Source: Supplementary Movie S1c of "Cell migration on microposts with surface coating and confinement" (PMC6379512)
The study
The authors make arrays of soft PDMS microposts (3 µm diameter, 13.4 µm tall, hexagonal layout), vary the gap between posts, the fibronectin coating and the presence of a cover above, and film how MC3T3-E1 mouse osteoblastic cells behave on them.

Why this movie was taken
It is one of a set comparing coatings and post spacings without a cover. Here the edge-to-edge gap is 4 µm and fibronectin coats the whole post surface, sidewalls included. The view is from above; the repeated round objects are the posts. The image looks like transmitted light (the paper used bright field for tracking), with no fluorescent marker. The blue mark is not explained, but is probably the manually tracked cell position and its path. The paper's imaging was generally one frame per minute for 6 h, starting about 6 h after seeding; this file has 57 frames, and its exact interval and duration are not given. No clock or scale bar is visible.

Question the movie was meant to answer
How do the cell's shape, protrusions and position change over time with this post spacing and coating?

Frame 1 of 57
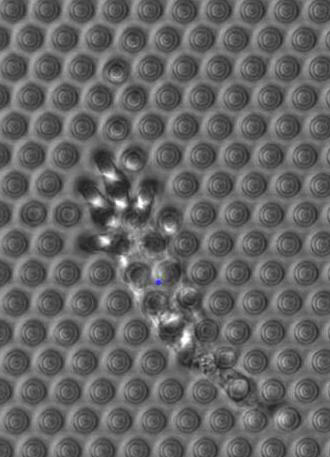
The system is a mouse pre-osteoblast, an adherent cell that crawls by gripping fibronectin through integrins. Those adhesions couple to actin, whose polymerization pushes protrusions forward while myosin contraction pulls on the anchors and must eventually free the rear. Here the anchors are slender PDMS posts that can bend, and because fibronectin also covers their sidewalls, the cell can grip tops or sink between posts and hold their sides. The experiment asks how this three-dimensional anchorage, with 4 µm gaps, shapes protrusion and net movement.

The cell is already spread and strongly elongated. Taking the 7 µm post pitch as a ruler, it spans roughly 65–70 µm, with granular cytoplasm threading around posts near the tracking mark. At one end it fans out over several posts, which look dark and stretched with bright patches between them; these are probably posts tilted by traction, although thick cell material between them could contribute. The other end narrows to a thin process reaching distant posts, with a granular patch along it. I take this as one cell, but without a nuclear or membrane label a second cell is not excluded. The broad fan could be the leading end and the thin process the tail, but only movement will establish polarity.

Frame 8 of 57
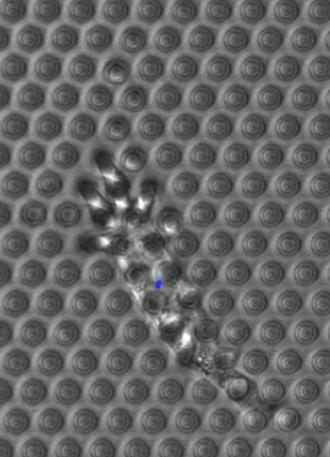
The cell holds its anchors at both ends while parts of its margin tighten between them, so this interval is mostly remodelling under tension, not migration. On the mid-body flank away from the thin process's neighbouring post, a stretch of ragged, granular border about 5 µm long, roughly one gap between posts, becomes a thin, straight edge at frames 5–7 and is already breaking up by frame 8. The narrow process pulls straighter too, its bulging outline around a post giving way to a taut border that lasts longer. This is probably actomyosin contraction drawing the membrane tight between adhesions, although retraction of small protrusions or a shift of the edge in depth could look similar.

Neither end clearly advances or lets go, and the tracking mark moves less than about 1 µm, too little to set polarity. The strongly distorted posts under the fan stay almost fixed, which fits steady traction balanced by post stiffness or posts stuck to their neighbours. One post just outside the fan does begin to straighten, its top creeping back by about 0.1 µm while unloaded posts stay still. The cell has probably eased its pull there, or released that post before filming began and the post is still recovering.

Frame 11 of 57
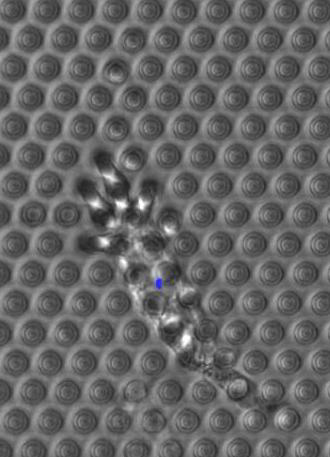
The cell stays anchored and tense while its contents rearrange inside the narrow process. In frame 8 the granules sit mostly as a compact cluster where the process leaves the body; by frame 11 they are strung out farther along it, toward the rounded post it wraps. These are probably vesicles or other organelles carried by motors on microtubules or pushed by cytoplasmic flow, although a change in their depth between the posts could add to the effect. The process therefore still exchanges material with the body, which alone does not make it a leading end or a tail.

Its borders remain taut and its grip on the far posts holds. The fan's distorted posts neither recoil nor tilt further, and the tracked position barely moves, so there is still no net migration. The faint blur crossing the posts beside the process shifts about two post spacings in one frame, too fast for crawling, so it is probably something drifting out of focus, not a new protrusion.

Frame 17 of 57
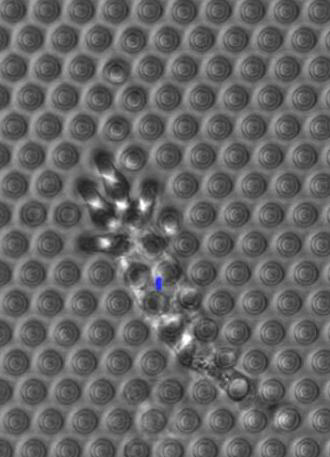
The cell stays pinned at both ends while its interior keeps rearranging, so this is still remodelling without migration. In the narrow process the granules do not stream steadily to the far end: they jostle and regroup from frame to frame, still filling the stretch between the body and the rounded post. This supports ongoing organelle traffic or local cytoplasmic flow but weakens any idea of one-way delivery to a growing tip.

On the mid-body flank facing the process, the hazy cell material between two neighbouring posts thins, and their outlines become clearer. The cell has probably drawn in a small web of membrane there, although cytoplasm sinking deeper between the posts could look similar.

The strongly distorted posts inside the fan neither recoil nor clearly lean further, and the far posts stay gripped. The post just outside the fan, however, finishes most of its slow straightening: by frame 17 its top has returned by about 0.25 µm since the start. A small load has probably left the fan's outer margin, while the main anchors hold. The tracked path lengthens by only a fraction of a micrometre, so contraction is not yet producing measurable travel. Strong grip on coated sidewalls could be holding the cell back, but this movie alone cannot show that.

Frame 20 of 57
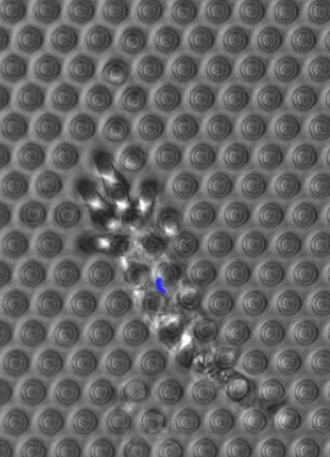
The cell still holds both ends while it redistributes material inside the narrow process. Its granules first look sparser, then by frame 20 fill a thicker, coarser cluster where the process leaves the body, with a smaller group remaining near the rounded post. This reversal fits organelles moving back and forth on microtubules, or local cytoplasm squeezed by contraction, better than steady delivery to a tip; granules rising into focus could also contribute.

The tracked position steps about 1 µm toward the process early in the interval, then nearly stops. With no advance at the far posts and no recoil of the fan's distorted posts, this probably reflects a small shift of the body's contents or tracking error, so it only hints that the process might lead.

The out-of-focus material beside the process now lingers over the same few posts without a visible link to the cell, so it remains a poor candidate for a protrusion.

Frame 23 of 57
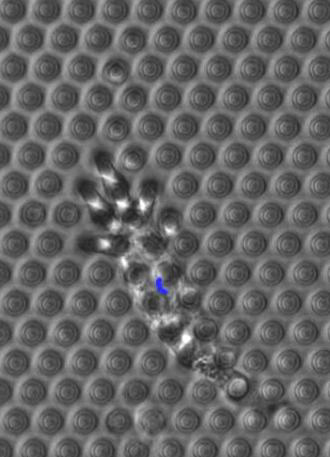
The cell keeps its grip at both ends while the contents of the narrow process shuttle back and forth. From frame 20 to 22 the granules loosen and spread toward the rounded post; by frame 23 they are gathered again into a thick cluster beside the body, and the stretch next to the post is sparser. This second gathering within a few frames strengthens the case for reversible movement, probably organelles switching direction on microtubules or cytoplasm squeezed by local contraction, over sustained delivery to a growing tip. Granules shifting in depth between posts could still exaggerate it.

The tracked position moves only about half a micrometre toward the side of the process, mostly in the first step, and then stalls. The fan's distorted posts keep their shape, and the far end gains no new post. Internal motion is therefore much livelier than movement of the whole cell, as expected if the anchors, rather than a quiet cytoplasm, limit travel, although these frames do not measure adhesion strength.

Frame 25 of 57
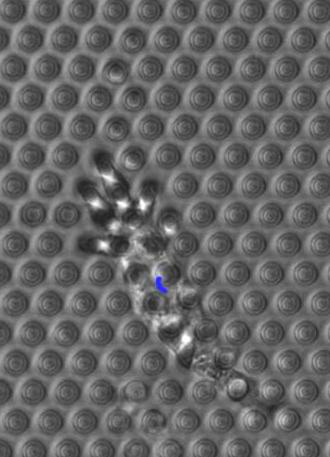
The cell still holds both ends, and its granules swing outward again: the thick cluster beside the body loosens in frame 24, and by frame 25 more granules lie between it and the rounded post. This third reversal makes back-and-forth organelle transport or contraction-driven sloshing more likely than one-way supply to a tip.

Where the body meets the process, the dark region at its last post sharpens stepwise into a wedge with a straight edge facing the granules. The cytoplasm has probably pulled away from that edge as the granules moved outward, leaving a taut border, though a slight tilt of the post could look similar. A mid-body post also shows a clearer outline, probably because the cell material over it has thinned or shifted.

None of this moves the cell: the tracked position hardly changes, the far end gains no post, and the fan's distorted posts do not recoil. The blurred material beside the process hops between neighbouring posts, again more like something drifting than a protrusion.

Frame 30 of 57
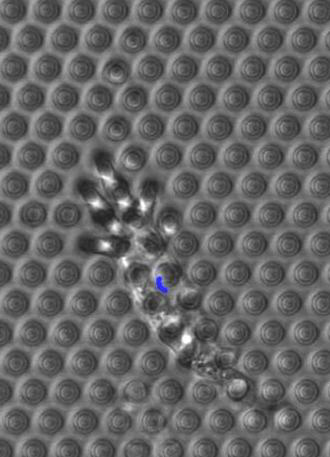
The cell keeps both ends anchored and runs another cycle of internal shuttling. Granules in the narrow process gather into a dense cluster beside the body by frames 28–29, then by frame 30 string out again toward the rounded post. This repeat fits reversible organelle transport or contraction-driven cytoplasmic flow, and still gives no sign of sustained delivery to a growing tip.

At the body–process junction, the dark wedge loses its straight edge as granular material lies against it again, while the neighbouring bright patch becomes more compact. The sharp border in frame 25 was therefore a passing state, not lasting retraction. Cytoplasm has probably flowed back around that post, perhaps with a small change in its tilt. Granules also stand out more along the mid-body flank away from the process's neighbouring post, suggesting that remodelling extends into the body, though a shift in depth could contribute.

The fan's posts hold until about frame 28. At frames 29–30 one central post starts to lose the bright patch on its inward side, the sign of a tilted post, while its neighbours keep theirs. The cell may be starting to ease its pull on that post, but two frames are too few to be sure. The far end gains no post and the track barely lengthens, so this activity still produces no net migration.

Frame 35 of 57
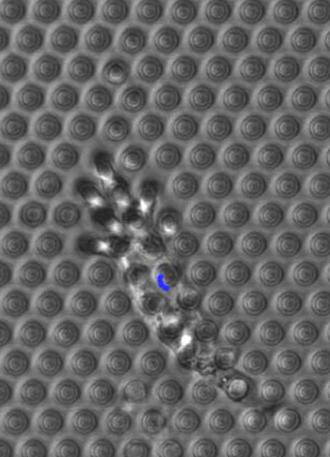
The cell begins to unload a central post in its fan while keeping its grip elsewhere. The bright patch that marks this post's inward tilt loses about a third of its strength between frames 30 and 35, and a rounder post outline starts to show, while the patch on the neighbouring post toward one side of the fan strengthens slightly. A focus shift would dim both, so the cell has probably relaxed its pull on one post and passed some load to another, although cell material leaving the post could also contribute.

The narrow process thins its contents in the middle. Through frame 31 the granules still stretch from the body toward the rounded post. From frame 32 they separate, and by frames 33–35 most are packed beside the body, a few remain against the post, and the stretch between them is sparse. Organelles have probably moved apart, or contraction has squeezed cytoplasm out of the middle, though sinking between posts could also hide granules. The membrane around the rounded post becomes easier to see as a taut, angular sleeve, so the process has probably narrowed but not broken.

The far end gains no post and the tracked position barely changes. One post easing has therefore not released the fan end, and the cell still has no demonstrated migration direction.

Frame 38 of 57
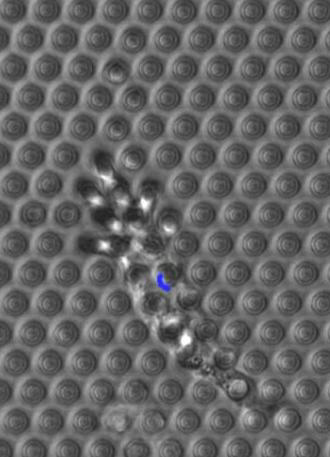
The cell partly closes the gap in its narrow process. In frame 36 the packed granules beside the body loosen, and by frames 37–38 they lie in a slimmer, beaded row from the dark junction post toward the rounded post, with some reaching back over the junction itself; a thin place remains in the middle. The process has therefore not been cleared or withdrawn, though this is only a partial refilling.

The row is straighter than the earlier clusters, which bulged between posts. The organelles are probably lined up along microtubules, or squeezed into a narrow cytoplasmic strand by tension in the cortex; without a label the two cannot be separated, and a shift in depth could sharpen the row.

In the fan, the central post continues to ease: its bright patch fades further and its top looks more like an upright, rounded post, while the patch on the neighbouring post toward one side of the fan stays strong. Traction is probably still being shifted between posts within the fan. The taut sleeve grips the rounded post and the tracked position is essentially unchanged, so this local unloading still brings no net migration.

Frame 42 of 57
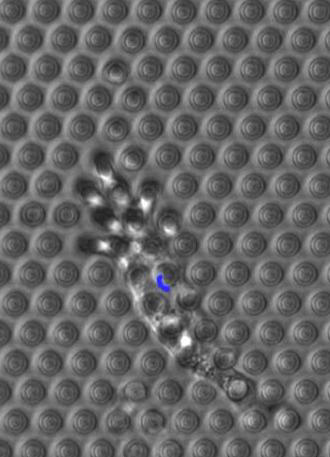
The cell pulls one side of its mid-body taut while both ends stay anchored. Along the flank facing away from the thin process's neighbouring post, the border is ragged and granular in frames 38–39. It smooths from frame 40 and by frames 41–42 forms a thin, nearly continuous edge running past several posts to the junction with the process. Actomyosin has probably tightened the cortex, perhaps as an actin bundle strung between adhesions, drawing small bulges inward. A change in the membrane's depth could also sharpen the edge. A shorter straight edge appeared on this flank around frames 5–7, so it can probably contract more than once.

In the process, the slim row of granules breaks up into a broader cluster beside the junction, leaving only a few near the rounded post: another reversal of internal transport or flow.

In the fan, the central post keeps easing until its top shows as a pale, rounded disc, while a bright patch grows on the inward side of the post in the next row toward the body. Traction has probably moved from one post to another within the fan, though cell material leaving the first could add to the effect. The far grip holds and the tracked position stays put, so the cell shifts tension without moving.

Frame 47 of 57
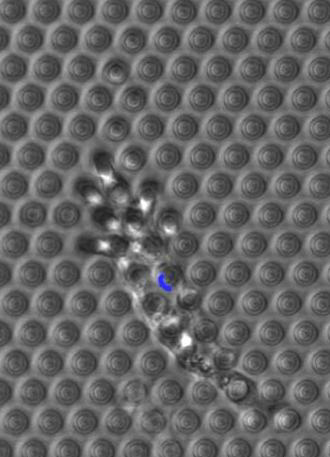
The cell holds its tightened flank while load keeps moving within the fan. The mid-body border that had pulled taut by frame 42 remains a mostly continuous edge down to the junction with the process, becoming only a little softer and broader by frame 47. Cortical tension there has probably persisted, though a small change in the membrane's depth could also blur the edge.

In the fan, the central post completes its easing by about frame 47: its bright patch has fallen to about a fifth of its earlier strength and what remains lies about 1 µm closer to the post's base than at frame 17. The post in the next row toward the body meanwhile gains brightness, and the post at one side stays strongly tilted. The cell has probably redistributed traction among its anchors instead of letting the whole end go.

In the process, granules bunch beside the junction by frames 43–44 and stay concentrated there, forming a coarse, dense cluster by frame 47; a few remain against the rounded post with a sparser gap between. This resembles earlier separations, so it is not evidence that the tail is being withdrawn. The sleeve still grips the rounded post and the tracked position is nearly unchanged, so neither end is freed and polarity remains unresolved.

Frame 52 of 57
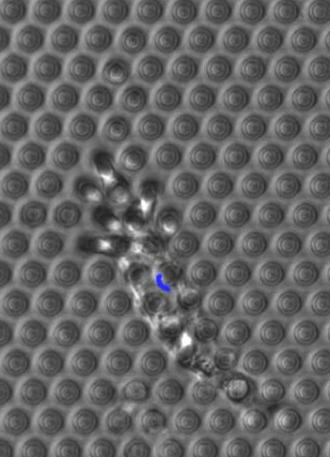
The cell lets its tightened flank loosen while still holding both ends, so the tension along that side is adjustable, not fixed. The edge that ran almost unbroken to the junction with the process in frame 47 starts to break into brighter streaks by frames 48–49. By frames 51–52 it is a rougher, segmented border, with small granular bulges between posts. Cortical actomyosin has probably relaxed or been rebuilt there, letting cytoplasm bulge out between adhesions, although a change in membrane depth could also brighten and fragment the edge.

Over the same frames an outer post of the fan eases: its bright patch loses about 40% of its strength and shifts about 0.6 µm back toward the post's base, while the strongly tilted post on the opposite side of the fan is unchanged. Traction has probably dropped at this one anchor. Its timing with the loosening flank suggests, but does not show, a shared fall in contraction.

In the process, the granules jostle but stay bunched at the junction, with a smaller group beside the rounded post, so no outward refilling has followed yet. The sleeve still grips that post and the tracked position shifts by no more than about half a micrometre. Partial relaxation therefore produces neither release nor travel.

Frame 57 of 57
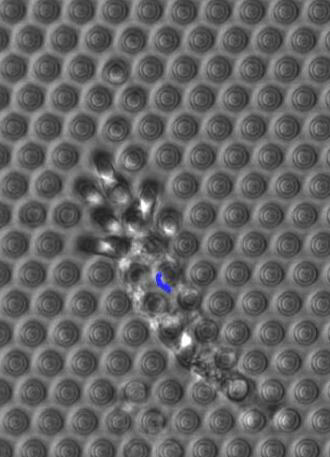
The cell refills its narrow process while the flank loosens further, ending the movie still anchored at both ends. In the process, the cluster by the junction shifts and breaks up through frames 53–55, and by frames 56–57 granules form a nearly continuous band reaching the rounded post. The bunching seen through frame 52 was thus another reversible phase, probably of organelle transport or cytoplasmic flow, though depth changes could contribute.

Along the mid-body flank nearer the fan, the remaining bright streaks give way to separate granular bulges, while a thin, straight border persists near the junction. Cortical tension has probably relaxed locally, not along the whole side.

The outer fan post that had eased by frame 52 is partly pulled in again: its patch regains strength and moves about 0.4 µm back toward the body, so the cell still grips it. The central post stays eased. The far end gains no post. Over the whole movie the track spans about 3–4 µm, roughly half a post pitch, toward the process. The cell shifts load between anchors without stepping to new ones; strong sidewall grip could explain this, but this movie alone cannot prove it.

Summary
This MC3T3-E1 cell is a contractile body strung between adhesive posts. Integrins probably grip the fibronectin, actomyosin pulls between the anchors, and bending posts take up the load. From frame 1 the cell is elongated over about 65–70 µm. Its broad fan covers strongly distorted posts that point toward the body, while a narrow process holds a rounded post at the other end. Both ends stay attached through frame 57.

The main lasting change is a shift of load inside the fan. A post just outside it straightens by about 0.3 µm, mostly by frame 17. A central fan post, steady until about frame 28, loses about four fifths of its bright patch by frame 47 and appears to spring back about 1 µm. A post in the next row toward the body and one at the fan's side gain brightness meanwhile. An outer fan post eases at frames 47–52 and is partly pulled in again by frame 57. Because some patches brighten while others fade, a focus change is not enough to explain this.

In the process, granules repeatedly cluster beside the body and spread out: bunched at frames 23, 28–29 and 47–52, sparse mid-process at 33–35, partly refilled by 38 and clearly by 56–57. One mid-body flank shows a short straight edge at frames 5–7, tightens over several posts at 41–47, and loosens after 48.

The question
The movie answers this partly. The overall shape persists: an elongated cell with a fan and a thin process (frames 1, 17, 30, 42, 57). Shape changes are local: flank tightening (frame 42) and loosening (52, 57), a taut sleeve around the rounded post (33–35), and posts easing one at a time in the fan (30–52). No protrusion clearly reaches a new post and neither end retracts. The tracked path spans about 3–4 µm toward the process, mostly by frame 21. That is about half a post pitch, and the path drawing itself wanders by about half a micrometre relative to the posts, so much of it could be tracking error. In companion movies of the set, the tracked cells in S1a and S1d crawl over several posts, whereas the one in S1b also stays within about one pitch. Stalling is therefore not universal, but with one tracked cell per movie and imaging that differs between them, spacing or coating cannot be blamed. In other work, MC3T3-E1 cells confined between post arrays of the same post size slowed as they elongated, and sped up when the rear let go and traction fell at both ends (PMC9061871). This cell resembles the elongated, loaded phase without the release. The unknown interval prevents calculating speed.

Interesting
First, the fan's posts unload singly and gradually while others take up load, instead of all releasing together. In S1a, posts with the same dark base and inner bright patch become upright and round when the cell leaves, which supports reading the fading patches as loss of tilt. My confidence is high for the change and moderate for a fall in traction, since cell material leaving the posts could contribute. Focal stacks of post tops and bases, a membrane label and blebbistatin would test this.

Second, granules reverse direction repeatedly in a process that stays anchored. This could be bidirectional motor transport or contraction-driven flow. I am fairly sure of the redistribution, but not of its cause. Labelled lysosomes or mitochondria, with nocodazole or blebbistatin, would separate the two.

Third, several posts farther beyond the fan look displaced toward the cell and do not move at all, unlike the nearer one that straightens early. In S1a some posts keep a small offset after a cell leaves, so these may mark an earlier passage, which would make the fan the rear; fabrication defects are equally possible. Confidence is low. Imaging before seeding and a membrane dye would distinguish these.

